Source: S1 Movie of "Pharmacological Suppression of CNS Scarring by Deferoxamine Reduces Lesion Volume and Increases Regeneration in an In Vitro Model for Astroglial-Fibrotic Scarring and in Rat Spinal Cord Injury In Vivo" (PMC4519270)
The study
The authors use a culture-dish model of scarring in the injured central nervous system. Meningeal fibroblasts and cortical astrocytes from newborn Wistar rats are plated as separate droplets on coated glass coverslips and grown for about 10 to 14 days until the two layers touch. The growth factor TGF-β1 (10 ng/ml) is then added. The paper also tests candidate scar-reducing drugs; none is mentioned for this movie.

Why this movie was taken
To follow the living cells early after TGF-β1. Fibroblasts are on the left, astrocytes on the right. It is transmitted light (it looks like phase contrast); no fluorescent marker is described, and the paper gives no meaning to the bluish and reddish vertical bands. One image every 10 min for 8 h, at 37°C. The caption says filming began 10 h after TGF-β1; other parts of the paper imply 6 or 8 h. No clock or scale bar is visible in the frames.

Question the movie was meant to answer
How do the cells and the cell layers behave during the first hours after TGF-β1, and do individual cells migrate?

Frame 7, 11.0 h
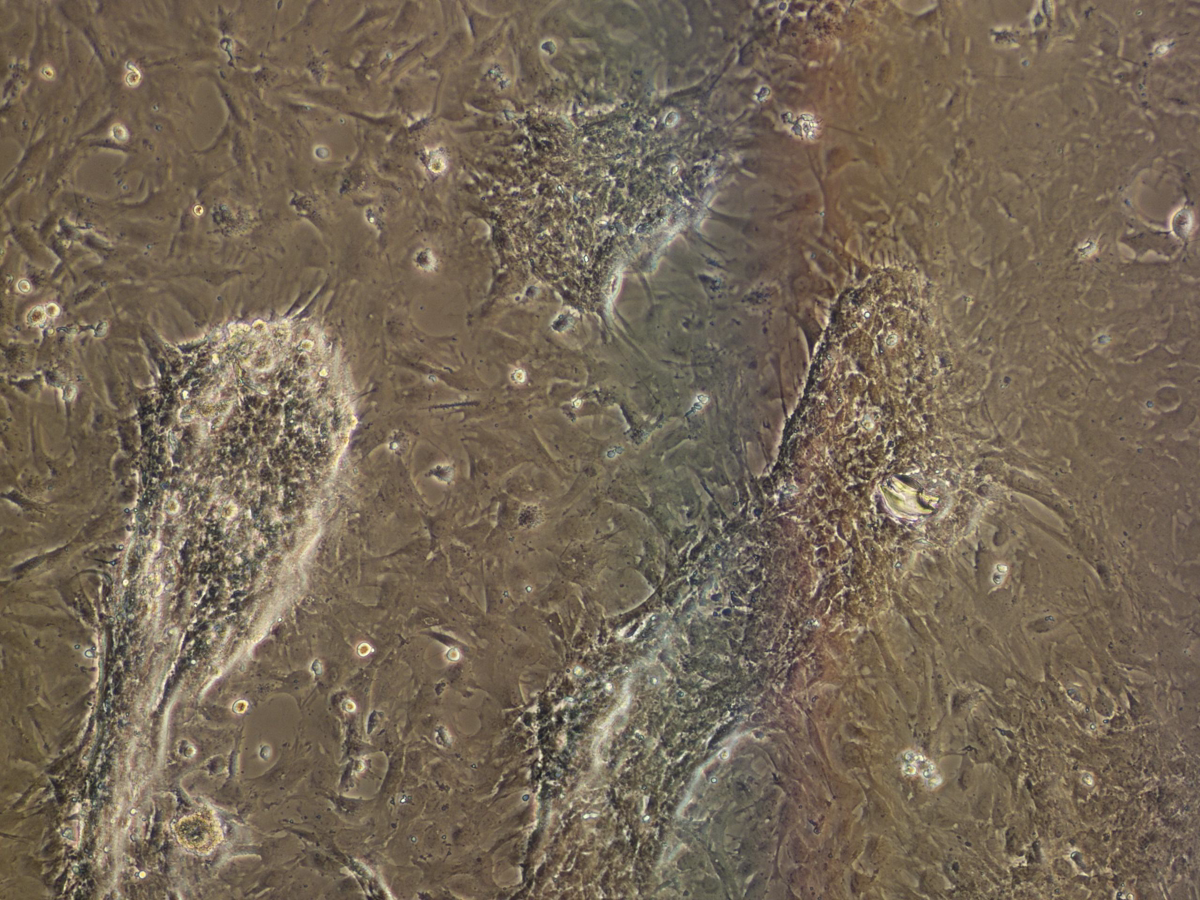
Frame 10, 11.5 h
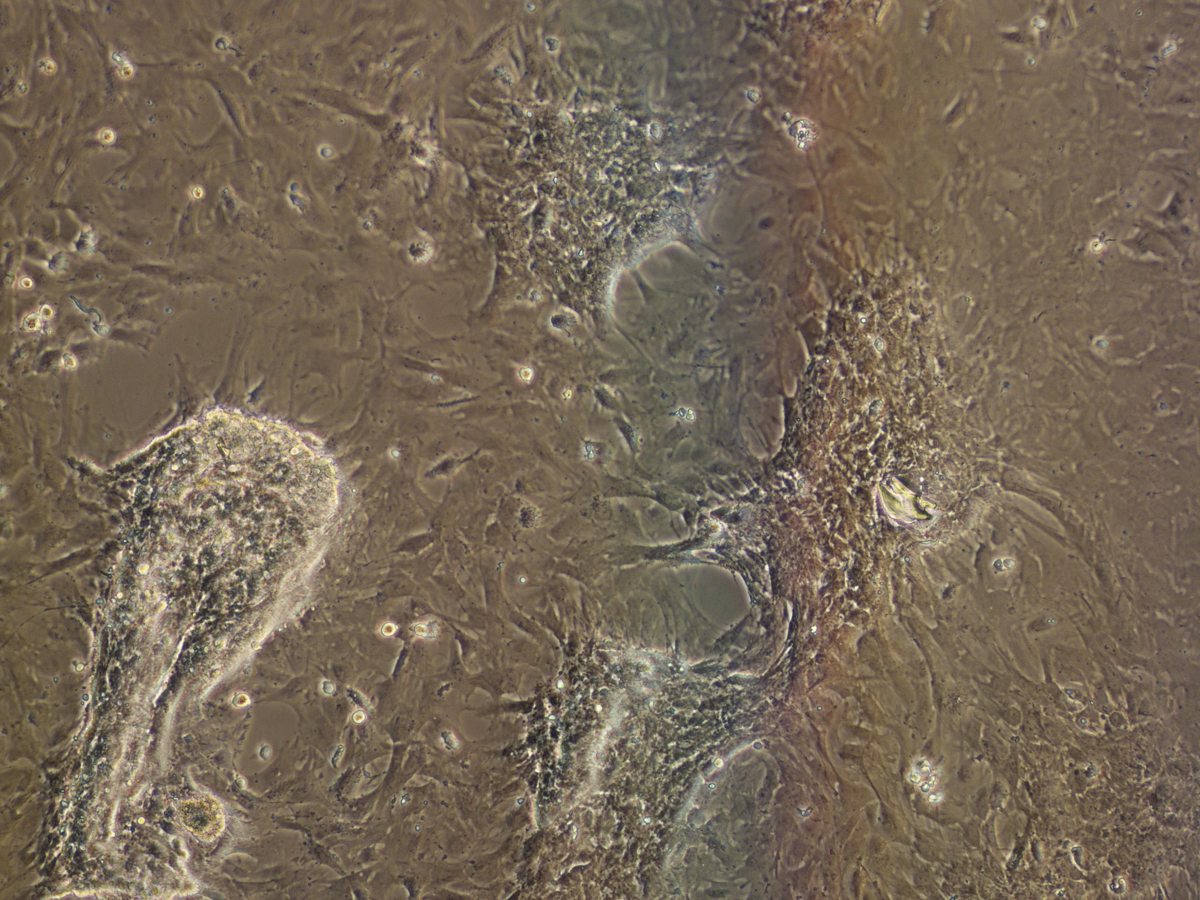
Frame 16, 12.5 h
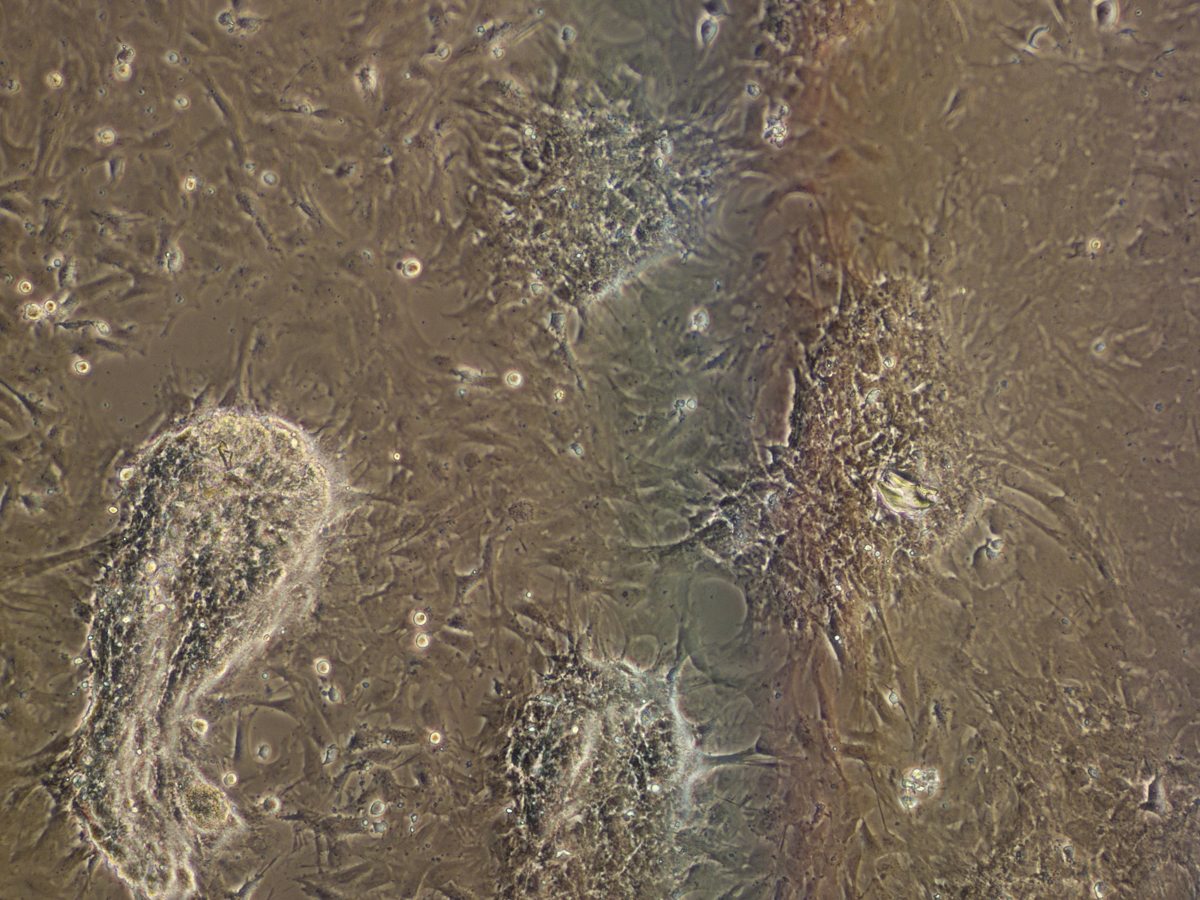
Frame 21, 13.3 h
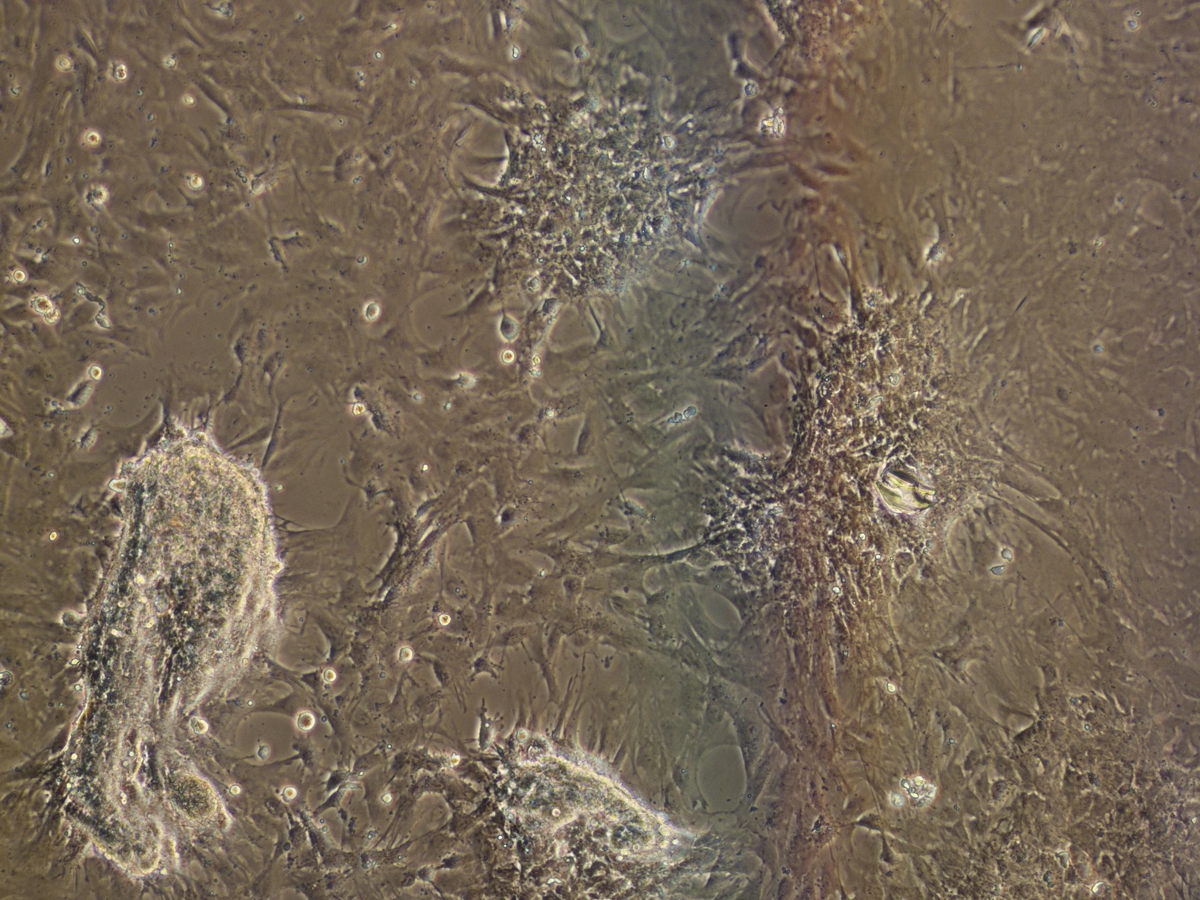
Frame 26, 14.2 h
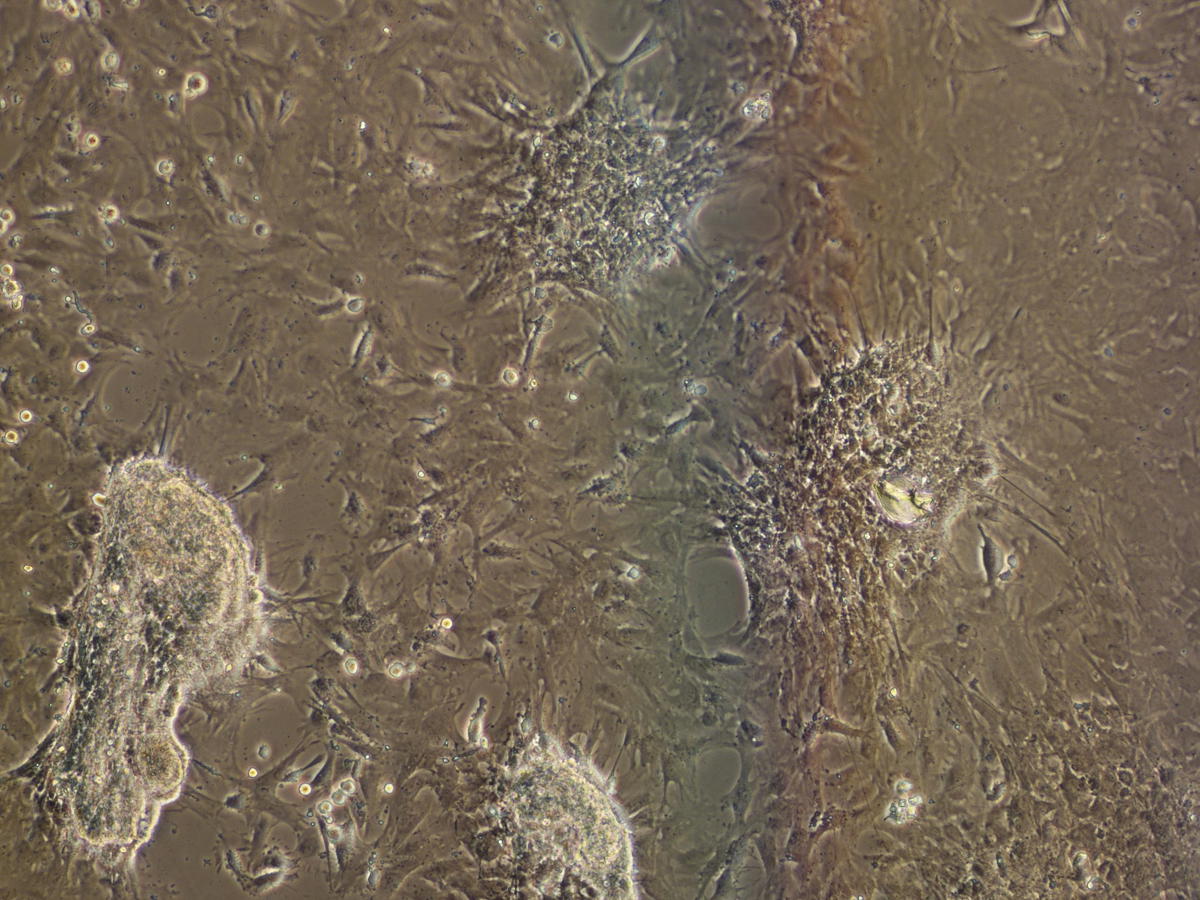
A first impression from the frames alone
The masses shorten by hold-and-slip, and slips at separate masses sometimes share a 10 min step. Seen: edges hold for tens of minutes, then recoil within one interval. Slips at separate sites share steps at 11.2, 11.5, 14.2 and 15.8 h (frames 8, 10, 26 and 36). Known: contractile tissue on finite adhesions can store tension and fail abruptly. Inference: the thin layer or shared matrix may carry load, so one failure triggers another. The number of slips is small, so chance or a shared disturbance of the dish remains possible.

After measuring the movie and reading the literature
Scar-like cell clumps shrink in sudden jerks
In two films, clumps of fibroblasts shrink by holding nearly still and then jerking within ten minutes, but the films do not show that a jerk in one clump sets off a jerk in another.

What these films cannot settle comes first. No force, inhibitor, cut, faster filming or untreated control exists here, so why the clumps jerk is untested, and only strong coupling between clumps could have been detected.

What is seen is jerky shrinkage. All four masses in S1 move unevenly: the spread of step sizes (CV) is 0.65-1.13, against 0.06-0.07 in two astrocyte fields and 0.28-0.43 in three fibroblast-layer fields. Slips are frequent only in the left (10 of 48 steps) and bottom (16) masses; top and centre had three and two. The bottom count is least safe, as the mass is clipped and has few tiles. My slip score alone is not specific, since crawling cells in the gap also exceed it in 18 steps, but margins visibly recoil and leave bare ground. Drift is at most 1.2 px. In S2 one of two clusters clearly does the same, with a 131 px jump.

Are slips shared? Of four steps named by the first reader, two are clear. At frame 8 only the left mass slipped; at frame 10 two 'separate' masses were one body tearing. Frames 26 and 36 are shared. Tests disagree. Null: step count 6 against 5.4 (p=0.48), rank correlation 0.05 (p=0.22), area loss p=0.37-0.98, S2 4 against 3.7. In favour: pair counts p=0.007 and 0.011 at two thresholds but 0.11 at a third; three-mass peaks p=0.015, all from frame 36; left-bottom peaks 4 against 1.45 at the main threshold. These are uncorrected, and the left-bottom excess disappears with area loss. A simulation says coupling of 40% of slips would usually be found, 20% usually missed.

Does the layer carry the load? Motion rises near left slips to about 150 px, but without an inward direction, and the left-bottom gap moves equally whether left slips alone or with bottom. The S2 neighbour stayed still during the great jump. Triggering is therefore unsupported, though not excluded.

The best account, by inference, is a contractile clump losing local attachments; rhythmic contraction cannot be separated at 10 min. The source paper already reports contraction 'in waves', shows it for the left mass in Fig 2, and says cells hold on before being pulled in. What remains new is measurement, not phenomenon.

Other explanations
(1) Triggering through the thin layer. FOR: frames 26 and 36; pair counts p=0.007-0.012 at two thresholds; L-B peaks 4 vs 1.45; frame 21 has the largest L-B gap motion (7.0 px, mean 3.3). AGAINST: step count p=0.48 and rank correlation p=0.22; area metric null; gap motion 4.1 px both for L alone and L+B slips; no convincing directed far motion (isolated bins at p=0.02 for T and 0.04 for C among many); S2 null. Likelihood 0.15, any strength.
(2) Shared dish disturbance. FOR: several masses at frame 36, which drives the three-mass excess. AGAINST: no stage jump, astrocyte field quiet. 0.1.
(3) Tearing of one continuous mass (C-B, frame 10). Seen; explains part of 1 of 4 named coincidences. 0.95 for that event.
(4) Measurement artefact. FOR: crawling cells alone push slipped fraction past 0.5 in the L-B gap, B clipped, late L mask loses smooth interior. AGAINST: CV control and direct views. 0.05 for jerky motion; 0.5 for the L-B excess.
(5) Rhythmic active contraction rather than passive loss of grip. FOR: the paper's word 'waves'. AGAINST: bare areas and recoiling margins. Not separable at 10 min; 0.2.

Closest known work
PMC4519270 (opened), nearest: same cultures and movies; reports contraction waves and holding on before being pulled in. Left as new: only the step-by-step numbers and an underpowered coincidence test, not a new phenomenon.
PMC3724772 (opened, passages): fibroblast monolayers contract forcefully and help sheets detach; release by cooling, no stepwise slips.
PMC2764386 (opened, passages): single fibroblasts extend, retract and contract gel, filmed every 10-20 min; not aggregates on glass.
PMC4445457 (not opened): coordinated contractile pulses in fly epithelium; different tissue and scale.
First hits of checks gave no match for slips coupled between aggregates; limited search.

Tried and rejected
Drift and repeat check: nothing that explains slips. Area loss per mass: noisy late, kept as second metric. Margin block matching dropped fast tiles, replaced by slipped fraction, whose printed statistics were cut off and rerun. Slipped fraction then failed a specificity control in the L-B gap (18 steps), so burstiness now rests on CV of median displacement and direct views. Debris tracks hopped. Inward-motion test came out null. Power simulation made me withdraw 'independent' from the title and sentence.

